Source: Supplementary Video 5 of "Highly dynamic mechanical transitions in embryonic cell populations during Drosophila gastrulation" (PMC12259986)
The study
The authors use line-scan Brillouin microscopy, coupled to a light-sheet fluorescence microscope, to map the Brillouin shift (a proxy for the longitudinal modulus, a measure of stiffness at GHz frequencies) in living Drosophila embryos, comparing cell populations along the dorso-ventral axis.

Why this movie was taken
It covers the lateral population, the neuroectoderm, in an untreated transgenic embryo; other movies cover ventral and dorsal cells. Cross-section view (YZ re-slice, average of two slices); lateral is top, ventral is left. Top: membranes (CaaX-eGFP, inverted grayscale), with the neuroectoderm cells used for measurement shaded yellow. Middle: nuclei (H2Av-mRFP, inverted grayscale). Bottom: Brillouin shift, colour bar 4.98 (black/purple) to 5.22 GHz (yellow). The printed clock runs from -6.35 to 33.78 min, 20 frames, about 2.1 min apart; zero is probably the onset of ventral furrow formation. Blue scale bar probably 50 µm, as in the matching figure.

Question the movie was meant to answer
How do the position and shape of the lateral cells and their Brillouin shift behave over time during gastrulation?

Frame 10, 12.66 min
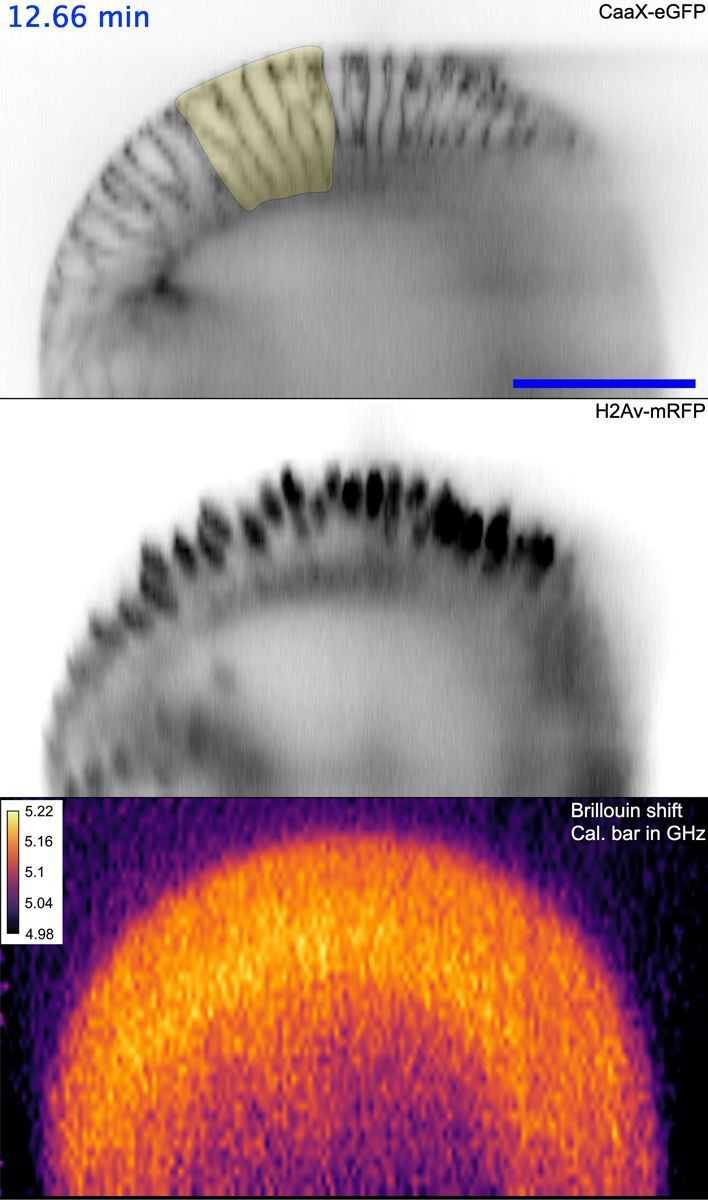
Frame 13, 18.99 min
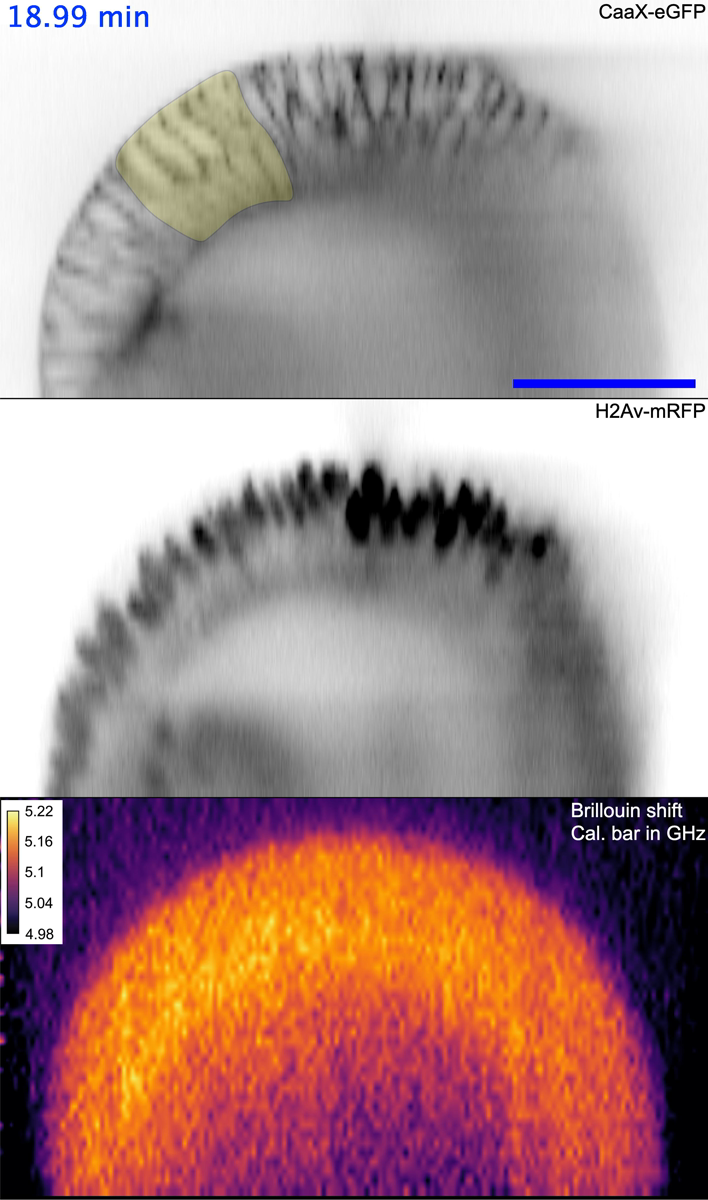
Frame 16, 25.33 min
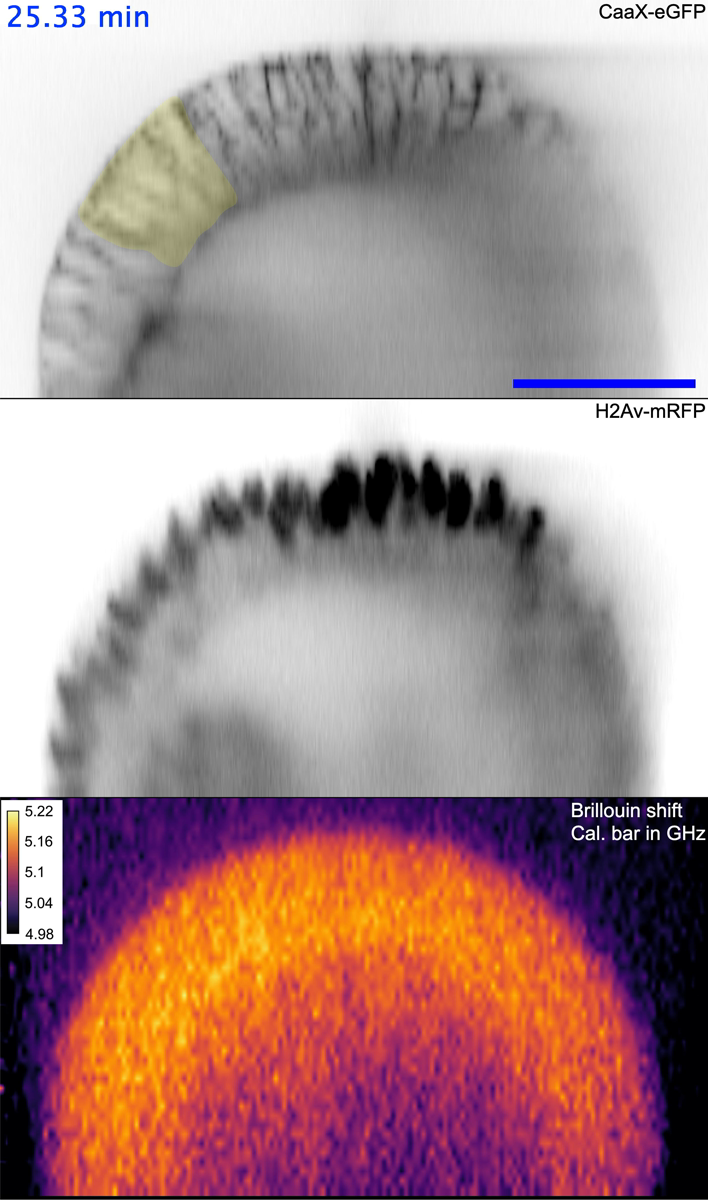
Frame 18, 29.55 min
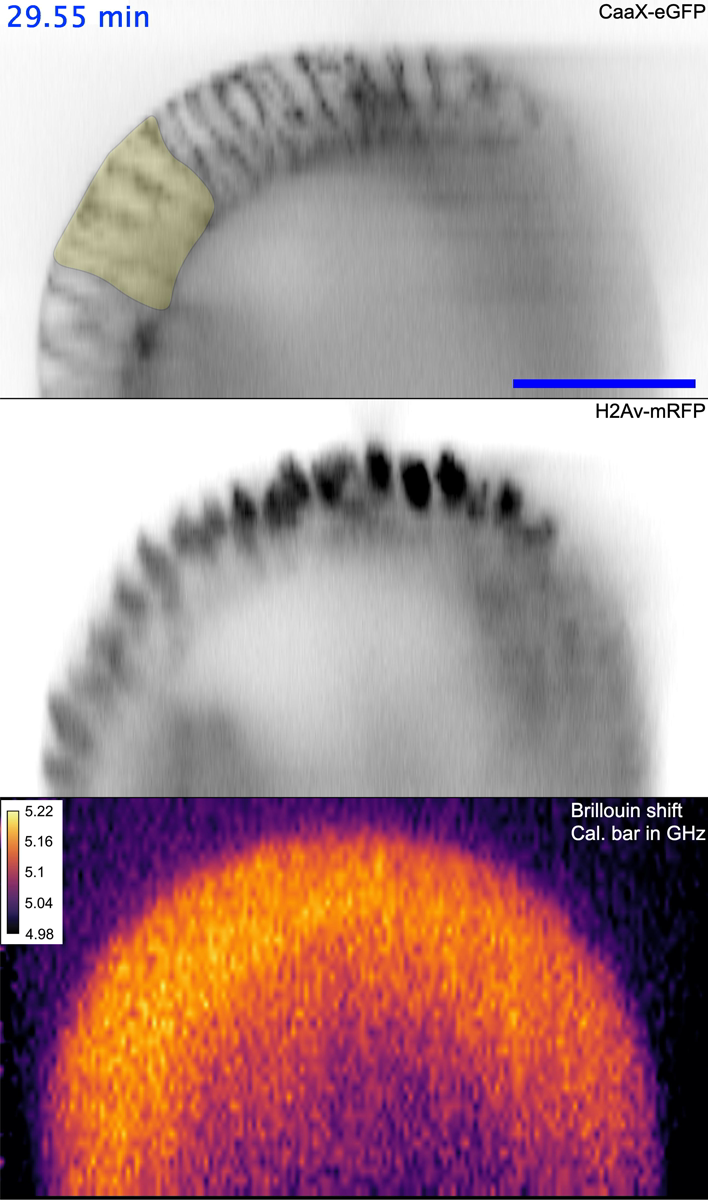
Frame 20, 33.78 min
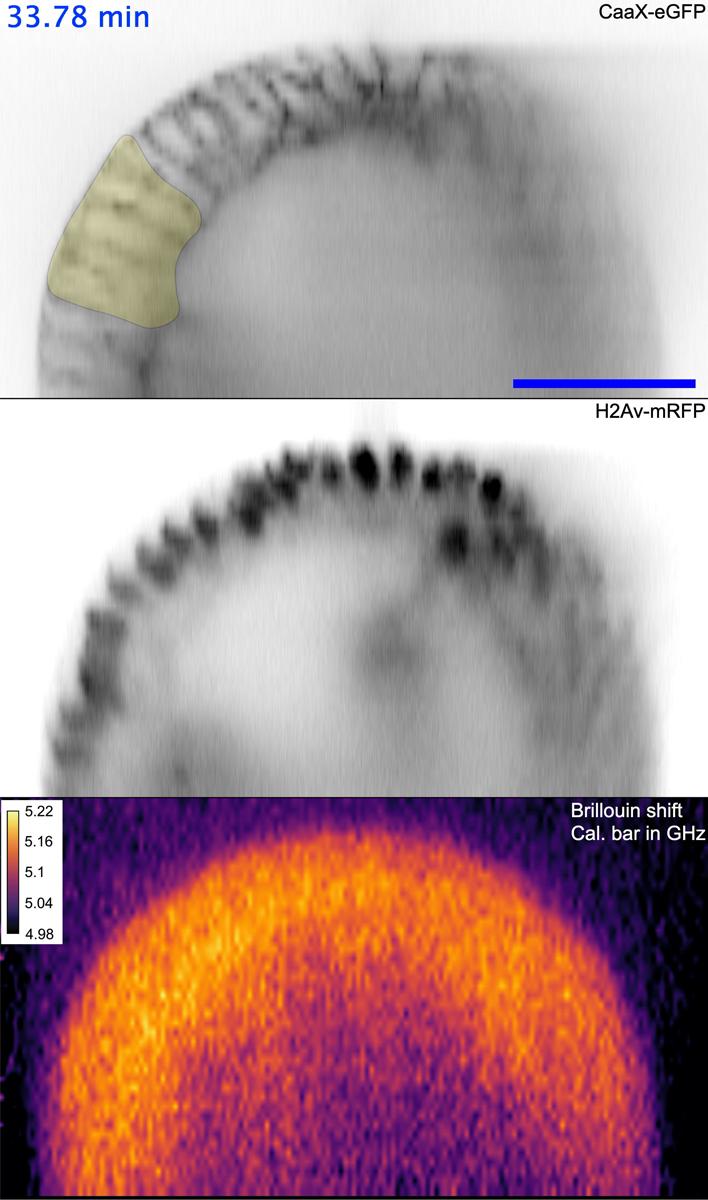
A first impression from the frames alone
The membrane cleft stays nearly in place while ectoderm streams toward it. Seen: the CaaX-eGFP focus appears around 8 min. By eye it creeps only about 25 µm ventrally by the end (if the bar is 50 µm), while the neuroectoderm travels roughly three times as far. The gap between the group's ventral basal corner and the focus narrows, by eye from about 30 to 15 µm. Inference: if the focus were a fixed junction carried with the sheet, this gap should hold unless the intervening cells shrink. The focus may instead be a geometric site past which ectodermal bases slide over the mesoderm. That would make it a shear interface, letting the ectoderm move on after mesoderm deepening stops. The notes treat it as a settling cleft and do not compare the two speeds.

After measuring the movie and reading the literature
Fly outer layer slides past the inner cleft
In two movies of gastrulating fly embryos, the outer cell sheet moves further towards the belly midline than the edge where it touches the newly internalised tissue, so some outer cells pass that edge.

What is missing comes first. No single basal membrane was followed, no labelled cells were available, and nothing here tests friction, adhesion or force. The claim covers two embryos, one side each.

When fly mesoderm folds inward, the ectoderm on each side moves ventrally to close over it. The first reader noticed a dark basal spot at the cleft lagging behind the ectoderm and proposed that cells slide past it.

The lag is real but smaller than stated. From frame 9 to 20 the focus moves 26 µm, the shaded group's centroid 56 µm and its basal corner 47 µm, a ratio near 2. The focus pauses only from about 19 to 25 min.

Do cells pass it? I unrolled the section and tracked nuclei, sub-apical membranes and basal membranes. With three tracking settings, nuclei and sub-apical membranes slip 9-12° past the focus, in 6 of 6 runs; an image moved with the focus gives zero. Basal membranes are less certain: net slip ranges from 1.4 to 8.5° by setting. Time matters. Slip is 10-14° in all bands over frames 9-15; later it is absent, and the focus even outruns the basal band. Slip explains under half of the closing gap. Narrowing of the cells between, or their leaving the section, explains about as much. So the stated refuter is partly met.

Video 3 supports basal passage better. The mesoderm edge stays at 42-49° for about 27 min. Two starting positions dorsal to it both end ventral to it in all three bands and both settings, 12 of 12; basal flow there is about 20°, roughly 21 µm, and a still-image control gives zero. The edge is hand-drawn, but the dark basal band also lengthens ventrally while its dorsal end stays put. Of three single nuclei tracked, only one began dorsal to the edge. Video 1 looks similar by eye but could not be tracked; Videos 10 and 12 were not measured.

I conclude that the focus is a contact line that some ectoderm passes (likelihood 0.8). A shear interface that lets the ectoderm move on remains inference.

The source paper reports in bloc ventral movement and shows these embryos in Fig. 1 and the behaviour in Supplementary Fig. 1, without a comparison to the cleft in what I read. The nearest opened paper, Rauzi et al., measured 35 µm of ventral ectoderm displacement; a review describes the tube later spreading along the ectoderm. What is left as new is the slip values and timing, a modest addition to a known movement.

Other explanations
1. Fixed junction with narrowing or out-of-section exit of the cells between. For: a tracked 30-60° span shrinks by about 20-40%; axis extension overlaps (PMC11081494, abstract opening); no slip after frame 15. Against: nuclear and apical slip at the focus, and Video 3. Contributes about half; as sole cause 0.12.
2. Tilt: nuclei and apices pass the focus while bases stay fixed. For: basal slip in the main movie is fragile, and cells fan at the cleft. Against: basal band passes the line in Video 3, and basal slip in frames 9-15 is 10-14° in two settings. About 0.15 for the main movie.
3. Mesoderm spreads dorsally over the ectoderm. The known tube collapse and spreading (PMC3634451) would add to relative motion. In Video 3 the line barely moves while ectoderm does, so this is minor up to frame 22.
4. Tracking or mask artefact. The prior used first favoured slip, so it was removed; nuclear and apical results held. The Video 3 line rests partly on a hand-drawn mask. About 0.05.

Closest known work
PMC4846315 (Rauzi et al. 2015; opened, passages), nearest: lateral sheets move ventrally about 35 µm as a compact cohort after about 6 min. Same ectoderm motion; the passages read do not compare it with the basal contact line.
PMC3634451 (FGF review; opened, passages): after invagination the tube collapses, flattens and spreads dorsally along the ectoderm. So relative ectoderm-mesoderm motion is known in kind; here the ectoderm moves, earlier, over the tube.
PMC9081377 (opened, passages): lateral ectoderm in invagination; no passage on this interface found.
PMC11586522 and PMC11081494 (abstract openings only): shear in furrow formation; mesoderm pull on the germband.
McMahon et al. 2008 is cited in PMC3634451 but not read; from memory it separated mesoderm from ectoderm motion. Left as new: the slip values and their timing at the contact line.

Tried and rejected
Speed ratio of three: about 2. Focus fixed throughout: it pauses only at frames 13-16. Shaded edge as tissue marker: runs ahead of tissue. My first claim that three Video 3 nuclei crossed the line is withdrawn: at frame 12 only one of three tracked nuclei was dorsal to it (42.9° against 46.6°), and that track jumps 4° in two steps; replaced by band tracking. First claim of 9 µm basal slip in the main movie is withdrawn: it ranges from 1.4 to 8.5° by setting. Darkest-point tracking in Video 3 jumps between spots. Video 3 flow before frame 12 aliased. Video 1 flow failed, correlations 0.38-0.54. The twist homozygote also shows dark basal spots, so it was not used as a negative. No biological no-slip control was available; the zero was tested on synthetic images only.

